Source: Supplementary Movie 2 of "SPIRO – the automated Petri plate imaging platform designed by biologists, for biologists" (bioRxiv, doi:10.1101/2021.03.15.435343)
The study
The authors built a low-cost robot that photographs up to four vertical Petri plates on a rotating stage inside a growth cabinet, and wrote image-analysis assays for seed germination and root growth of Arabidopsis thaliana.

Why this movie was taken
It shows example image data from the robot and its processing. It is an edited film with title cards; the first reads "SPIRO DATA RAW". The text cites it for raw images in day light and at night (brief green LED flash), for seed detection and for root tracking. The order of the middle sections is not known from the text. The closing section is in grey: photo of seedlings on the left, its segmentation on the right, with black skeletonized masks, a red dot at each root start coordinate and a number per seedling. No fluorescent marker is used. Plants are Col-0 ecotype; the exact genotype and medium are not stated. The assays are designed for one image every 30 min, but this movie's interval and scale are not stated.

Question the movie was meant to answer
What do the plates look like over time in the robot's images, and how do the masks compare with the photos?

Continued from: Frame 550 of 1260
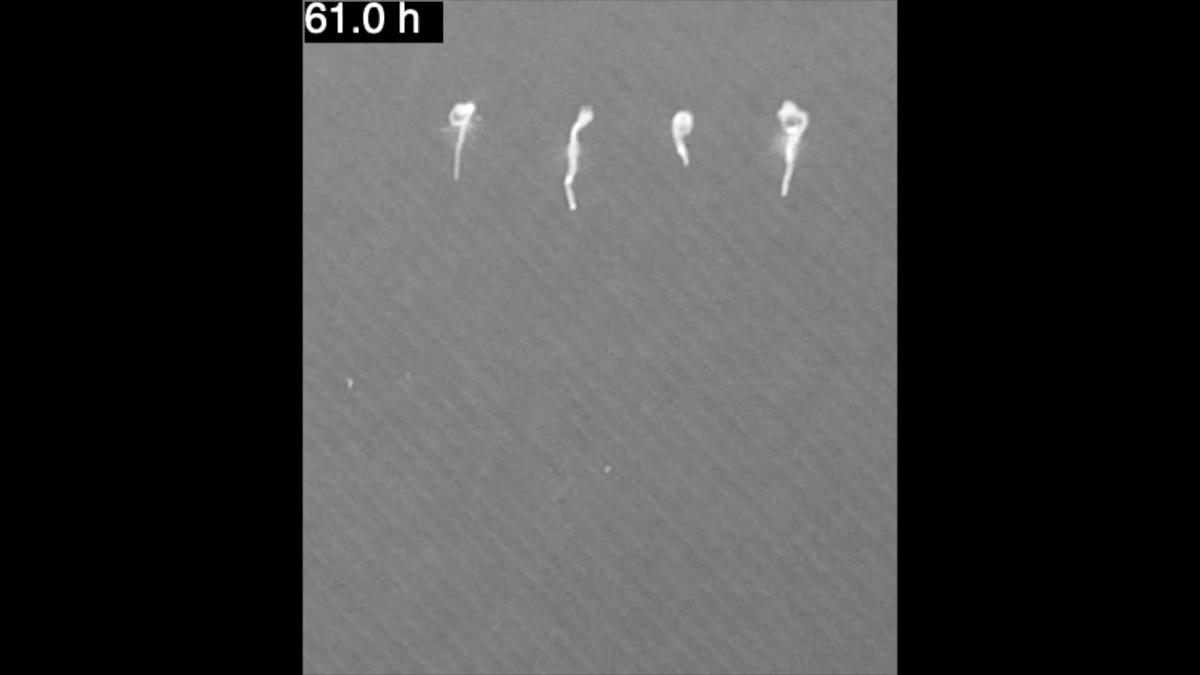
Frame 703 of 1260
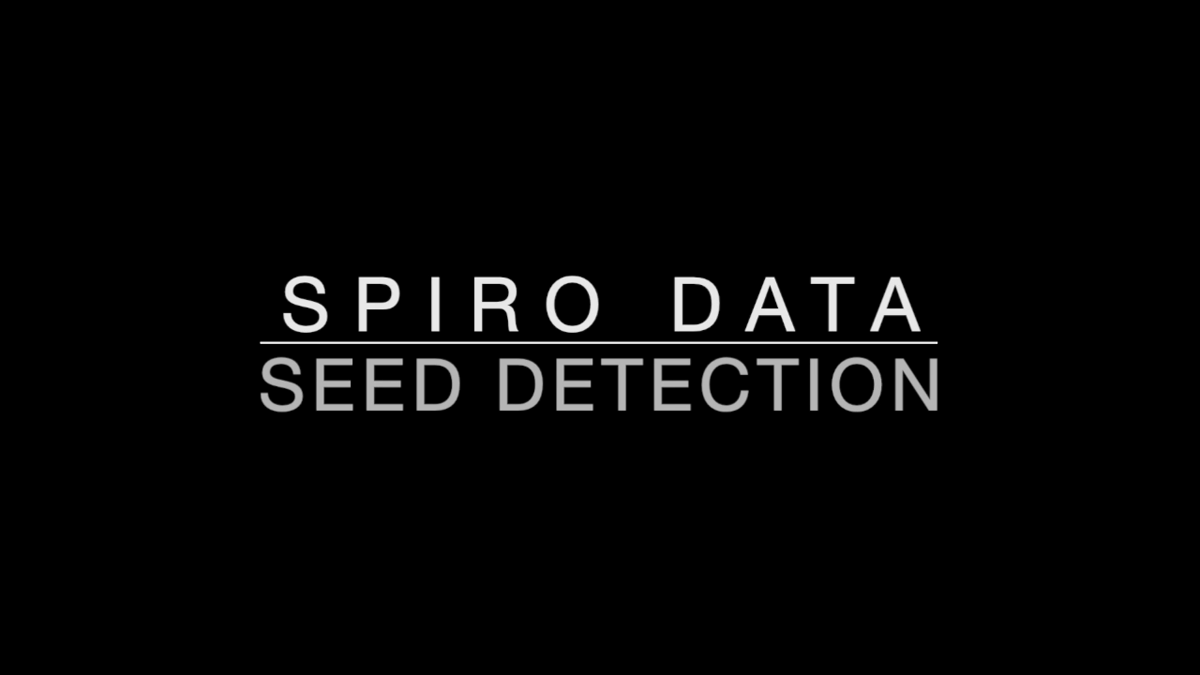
The four embryos have become established seedlings, drawing their cotyledons free and then growing at both ends. By 77 h the looped axes of the first and fourth have largely opened out, supporting my reading of bending hypocotyls. A small ring left beside the first is probably its empty seed coat. Cotyledons spread into broad blades by 95 h and keep enlarging more gradually to 145 h, probably by cell expansion fed increasingly by photosynthesis.

All four root tips advance throughout, fastest at 81–95 h (about 0.2 mm per hour). The late-germinating third gains least until 77 h, then matches the fourth and outpaces the first, so its tip draws level with the first by about 101 to 113 h before falling slightly behind again. It has a faint fuzzy collar by 73 to 77 h. Night begins to matter: at 73–79 h the roots grow as fast in the dark as in the preceding light, but on the next two nights they slow to about 0.14 mm per hour, against 0.18–0.21 by day. Exhausted seed oil could leave roots dependent on daily photosynthesis, although a cooler night is possible too. Older bends persist while new waves form near the tips, and the first root slants off vertical after 95 h, perhaps through contact with the agar. No lateral roots or clear true leaves appear.

The "Seed Detection" card shows no plants.

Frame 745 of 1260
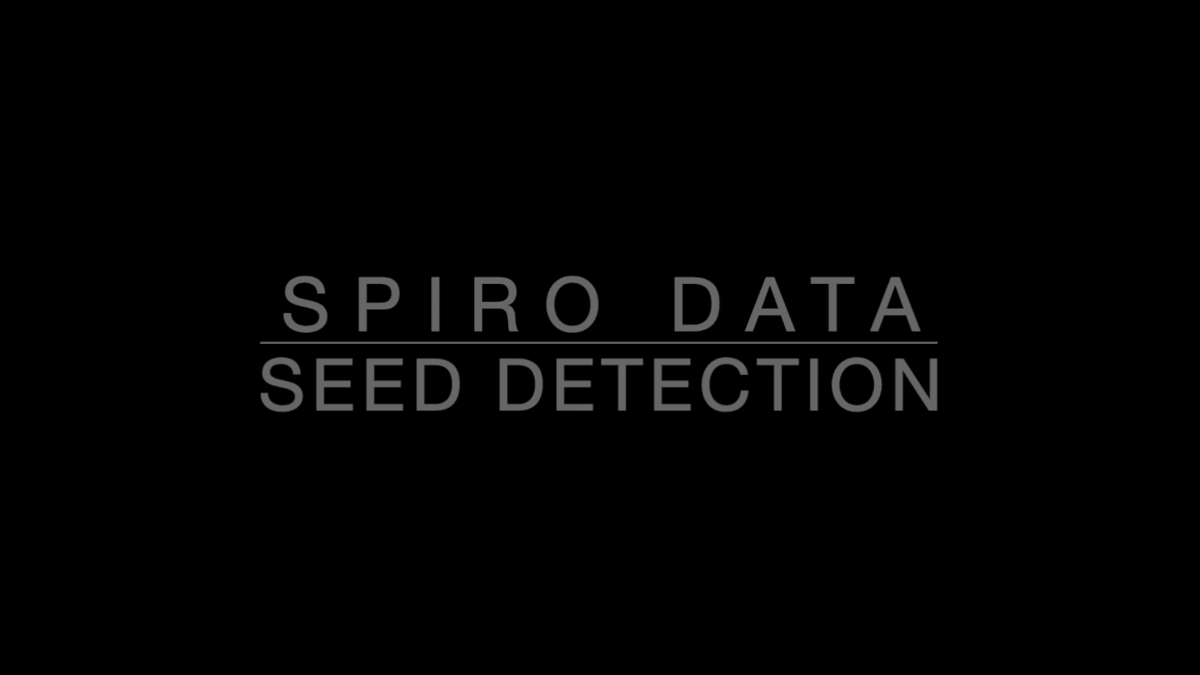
No seed or seedling is in view during this interval, which holds only the "Seed Detection" card as it brightens and fades, so it adds no evidence about growth, germination or the day-night cycle.

The coming section will probably return to the seed stage, where detection depends on the seed's own biology. In wild-type Arabidopsis, oxidised proanthocyanidins make the dead seed coat brown, yet in the earlier sections the seeds looked brighter than the agar, so light reflected or scattered by the coat should make an intact seed stand out as a compact body. An embryo that germinates breaks that compact outline as its radicle emerges, and the outline should then lengthen as the root grows. The staggered emergence seen earlier means that each seed would need to be followed separately. A dormant or dead seed would keep its outline, so detecting a seed says nothing by itself about whether its embryo is alive.

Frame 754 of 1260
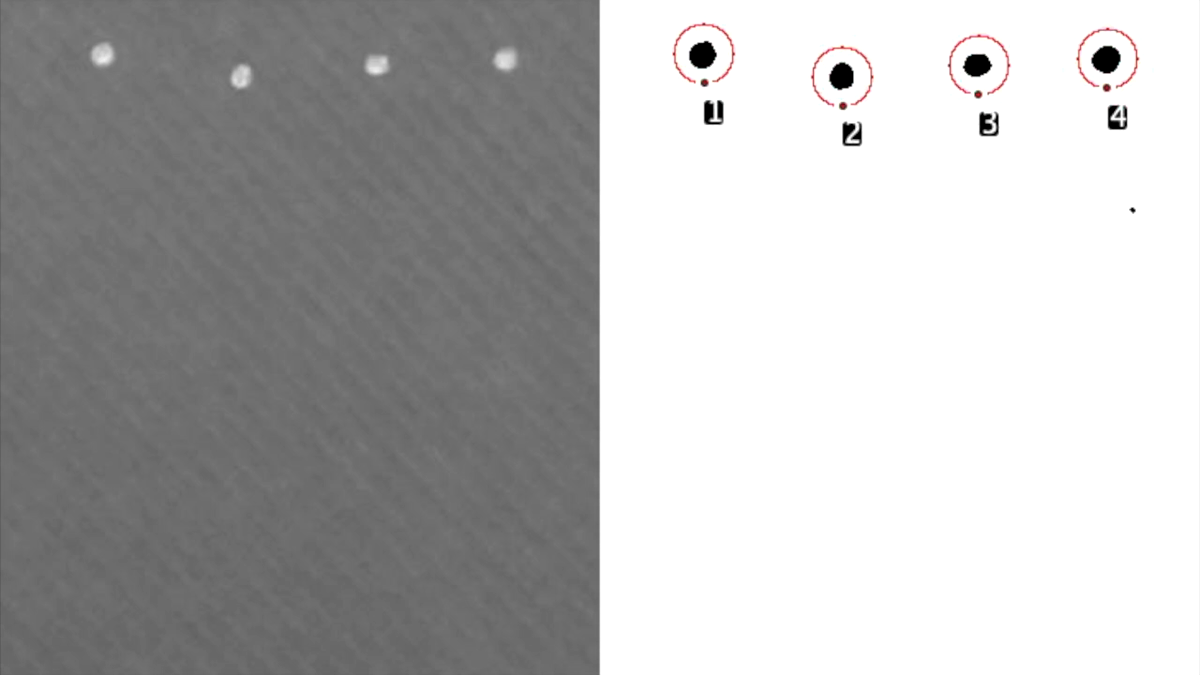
The four embryos are back at the seed stage, each still enclosed as a compact body with no visible radicle, so germination has not visibly begun. Their spacing matches the previous section, so they are very probably the same four plants, replayed from near the start. With no clock shown, their exact time since sowing is unknown. As before, imbibed embryos could already be metabolically active behind intact coats.

Each seed yields one compact, numbered mask, so detection agrees with the photo. The masks preserve slightly elongated outlines, the third lying more sideways and the second more upright, which probably reflects how each ellipsoidal seed settled on the agar. A much smaller speck below the fourth has no number and is too small to be an Arabidopsis seed.

The seeds again appear brighter than the agar, so light reflected or scattered by the coat probably supplies the contrast. Intact outlines still cannot show whether the embryos are viable.

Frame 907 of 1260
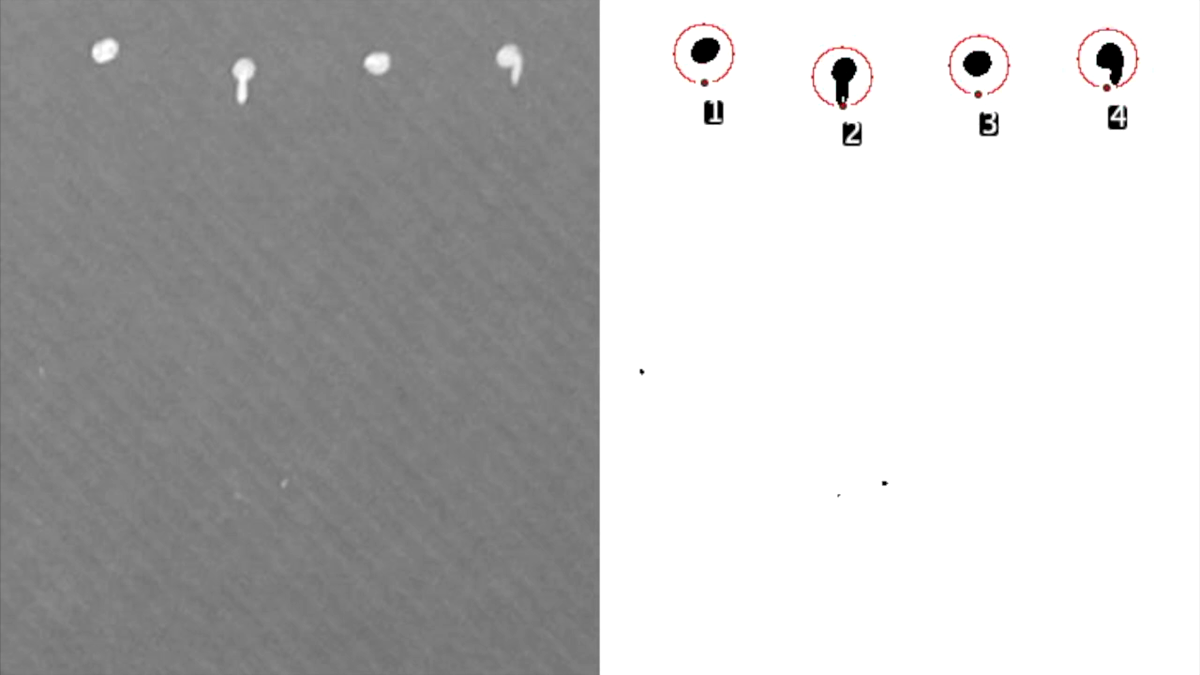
Two of the four embryos germinate after a long lag. All four stay compact for more than four-fifths of the interval, including a stretch of dimmer photos that is probably night, and soon after daylight returns the second lengthens slightly downward. By the end it has a straight radicle about one seed length long, while the fourth has one that leaves the side of the seed and hooks down, consistent with early gravitropic bending. The first is only slightly larger and more oblong, perhaps with its coat about to give way, and the third remains compact. This order matches the earlier four-seed section, so these are very probably the same plants.

The quiet lag followed by rapid emergence fits a mechanical threshold: embryo turgor and wall loosening probably build until the weakened endosperm yields. The second seed's body also sits slightly higher, perhaps pushed up by its radicle.

The masks capture both radicles, but partly fill the fourth's hook, so they record emergence better than its exact form.

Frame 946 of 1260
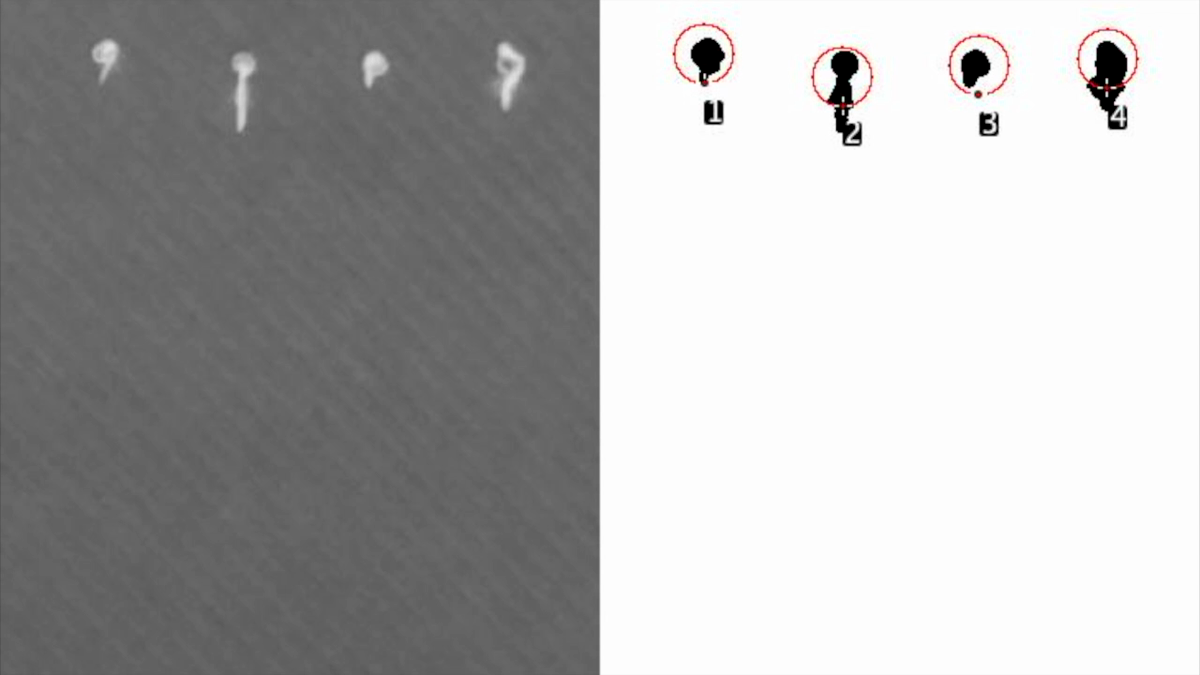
All four embryos have now germinated, and the two leaders are moving into seedling establishment. The first releases its radicle in the first half of the interval and the third somewhat after the midpoint, so the third was slow rather than dormant. By the end each has a short tail of up to about one seed length, angled downward. The second's axis roughly doubles, mostly by downward tip growth, while its seed body rises slightly, supporting my idea that the lengthening axis pushes it up.

The fourth's hook opens into an angular loop before turning down. Its bend is therefore probably not gravitropism alone, as I suggested: the hypocotyl also seems to be elongating while the cotyledons remain held in the coat.

A fuzzy halo appears around the fourth's axis from about the middle of the interval, probably collet hairs. Its mask fills both loop and halo, and the second's mask flares midway along the axis, probably for the same reason. Hair growth thus widens the outlines without adding root length.

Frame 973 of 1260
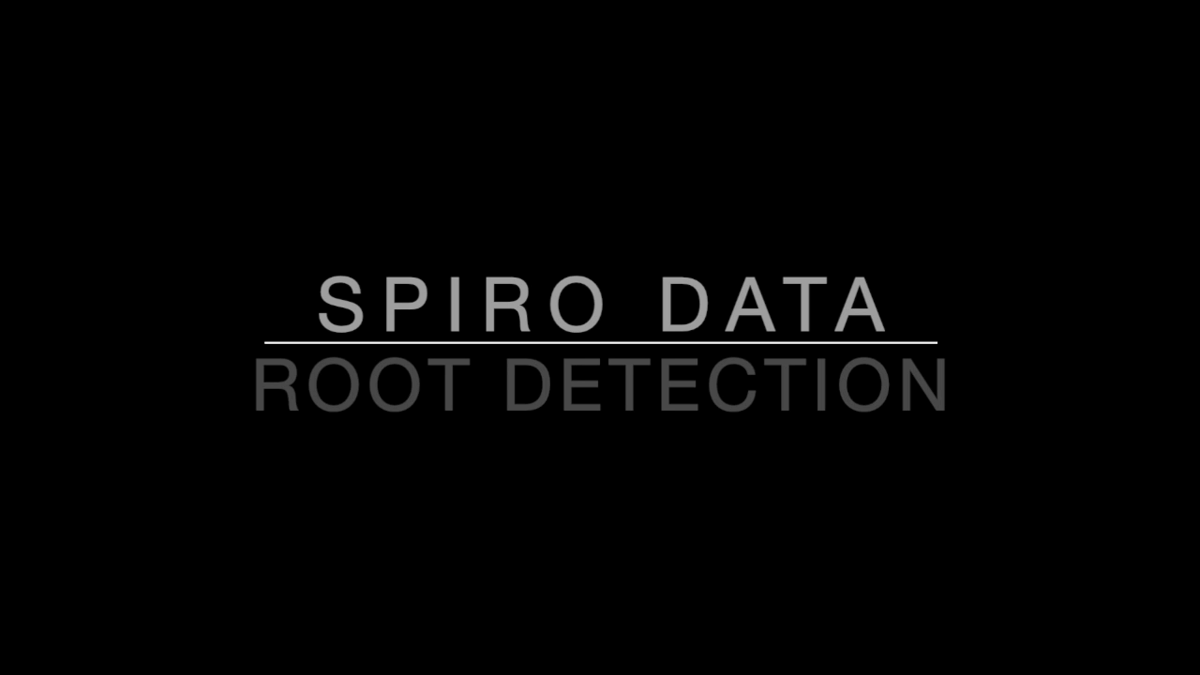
The seedlings continue early establishment until the title fade hides them, and every root that can be followed lengthens. The first's short radicle gains most in proportion, extending by roughly half, and the third's lengthens a little. The second's axis gains roughly a sixth, partly as its tip moves down and partly as its seed body rises, and becomes gently bent rather than straight, which suggests slightly uneven elongation between its flanks or contact with the agar. This fits cell expansion near the root tip, with the meristem probably beginning to supply more cells. One side of the second's seed body dims, perhaps because the cotyledons are starting to leave the coat. The fourth's tip also advances, but it keeps its angular loop, so its cotyledons have probably not yet pulled free.

A faint haze beside the first's upper axis may be its first collet hairs. The masks of the second and fourth stay broad around the upper axis, where such hairs probably lie, and their outlines vary more than the plants do. Outline area is therefore a poor stand-in for root length. The "Root Detection" card itself shows no plants, and its darkness is not night.

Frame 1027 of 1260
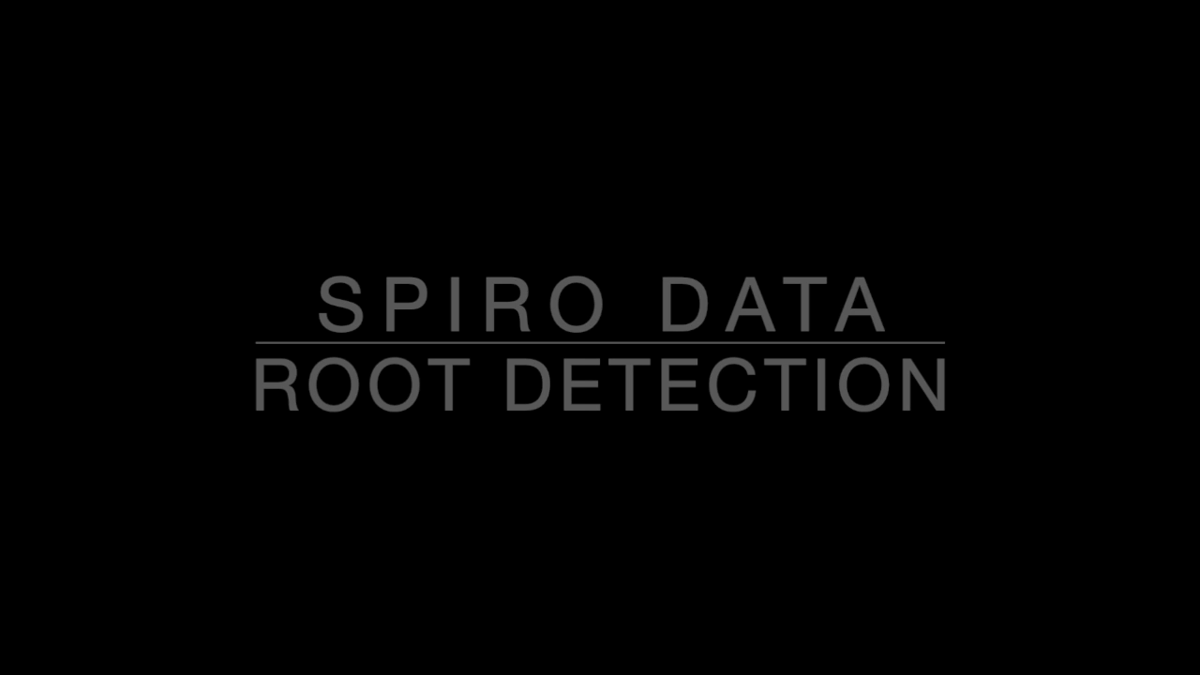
No plant is visible while the "Root Detection" card brightens and fades, so this interval adds no evidence about growth, and the seedlings' stage in the coming section remains unknown.

Measuring a root means separating it from the rest of a continuous axis. In Arabidopsis, root and hypocotyl meet at the collet, a boundary laid down in the embryo, and both sides elongate after germination. A root start placed at the seed would therefore probably include some hypocotyl, especially where the growing axis lifts the seed body, as the second seedling seemed to do earlier. Collet hairs mark the true junction but also blur its outline.

Reducing each mask to a midline should lessen the influence of hairs and broadening cotyledons, although either could still leave false side branches. Because mature root tissue stays fixed, real growth should appear as extension at the tip from a stable start point.

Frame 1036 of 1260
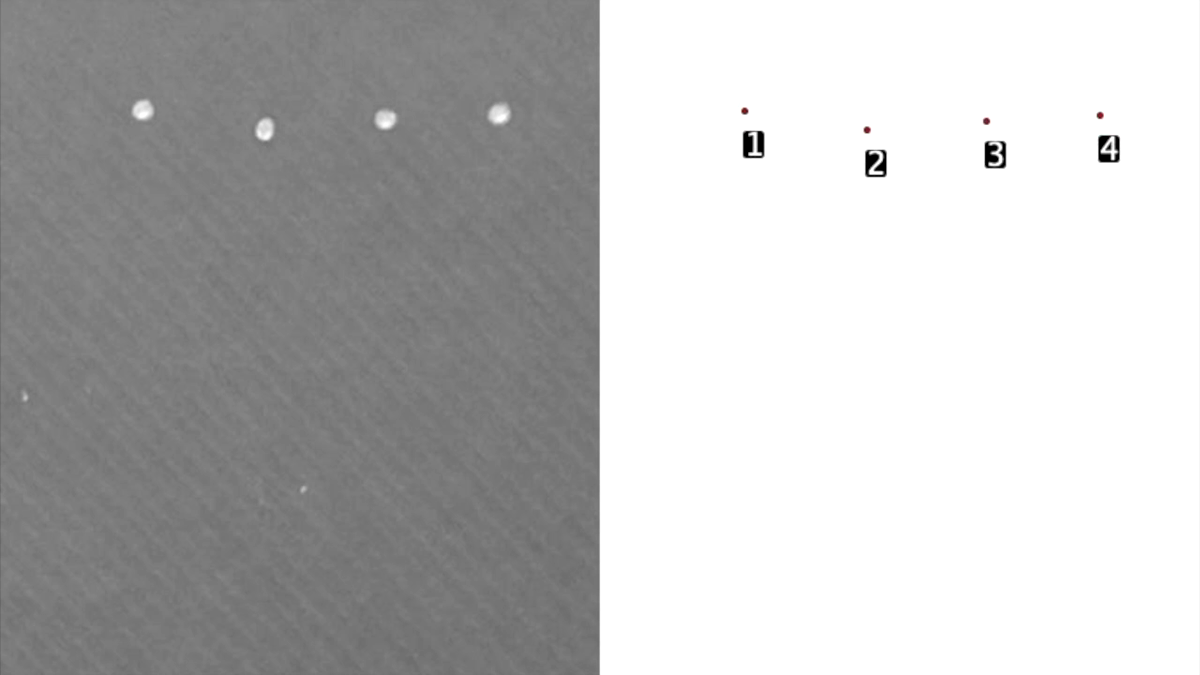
The four embryos are back inside intact seeds, with no visible radicle, so germination has not visibly begun. The spacing and the more upright second seed match the previous section, so these are very probably the same four plants. No clock is shown, and stillness does not exclude metabolic activity behind the coat.

Each seed has a numbered root start point but no visible midline, which suits the biology: the radicle exists inside the seed, but there is no emerged root to measure. A very short midline could still be hidden under the marker. The specks on the agar receive no start point.

The start points lie at about the seed centres. The folded Arabidopsis embryo keeps its radicle tip near the micropylar end, so emergence should begin up to about half a seed length (probably 0.2 mm) from the marker. If the markers stay there, early lengths would include that offset and some hypocotyl, supporting my earlier caution.

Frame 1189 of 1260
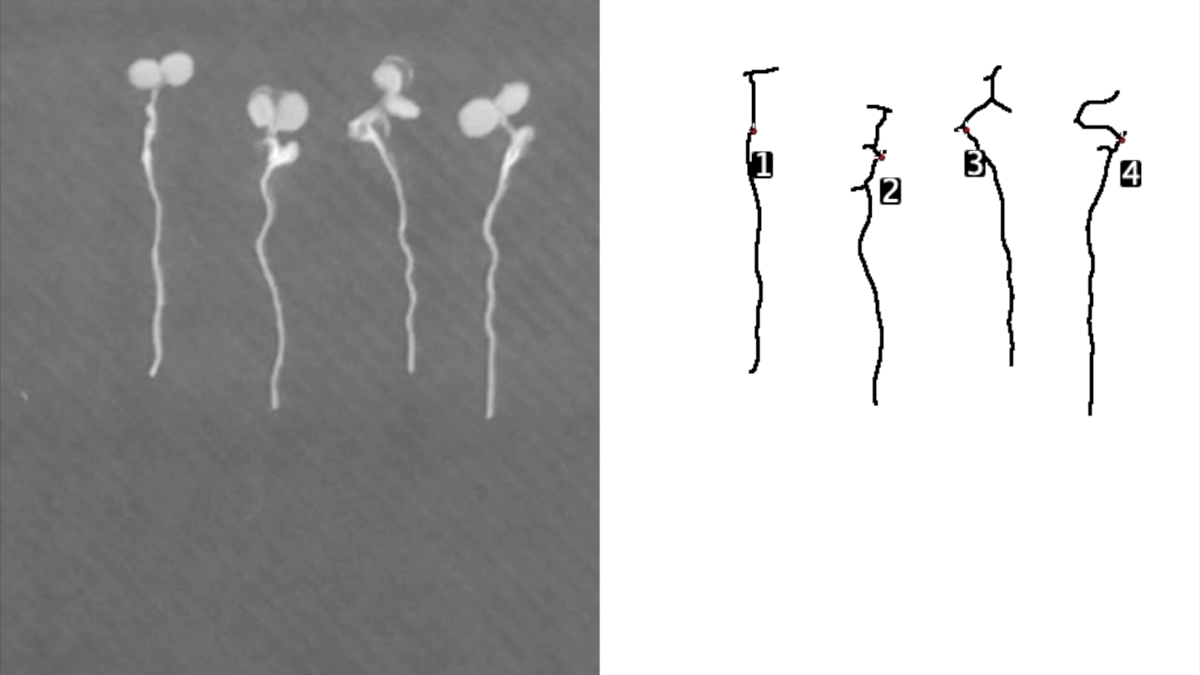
The four embryos pass again from intact seeds to established seedlings, and the start points eventually move as their axes grow. After a long quiet phase the second and fourth lead germination. The cotyledons then pull free and expand into broad blades, probably by cell enlargement fed by oil and then photosynthesis, while all four root tips advance steadily.

The third root gains least at first but most late on, its tip ending almost level with the first, as in the previous showing of these plants. Its meristem and elongation zone probably reached full output later, though the first also slows toward the end.

The start points stay near the seed for hours after each radicle emerges, and the midlines are then patchy: the second's radicle exceeds a seed length while only a fragment is traced. Early root lengths are therefore unreliable. Later the points shift down the axis and settle near the root-hypocotyl junction, so less hypocotyl should be counted. Those of the second and fourth afterwards move back up, the second's toward an appendage that is probably the shed coat, which could add apparent length without growth. The midlines then follow the root waves well, but false side branches appear around the second and fourth junctions, where collet hairs and perhaps coats lie.

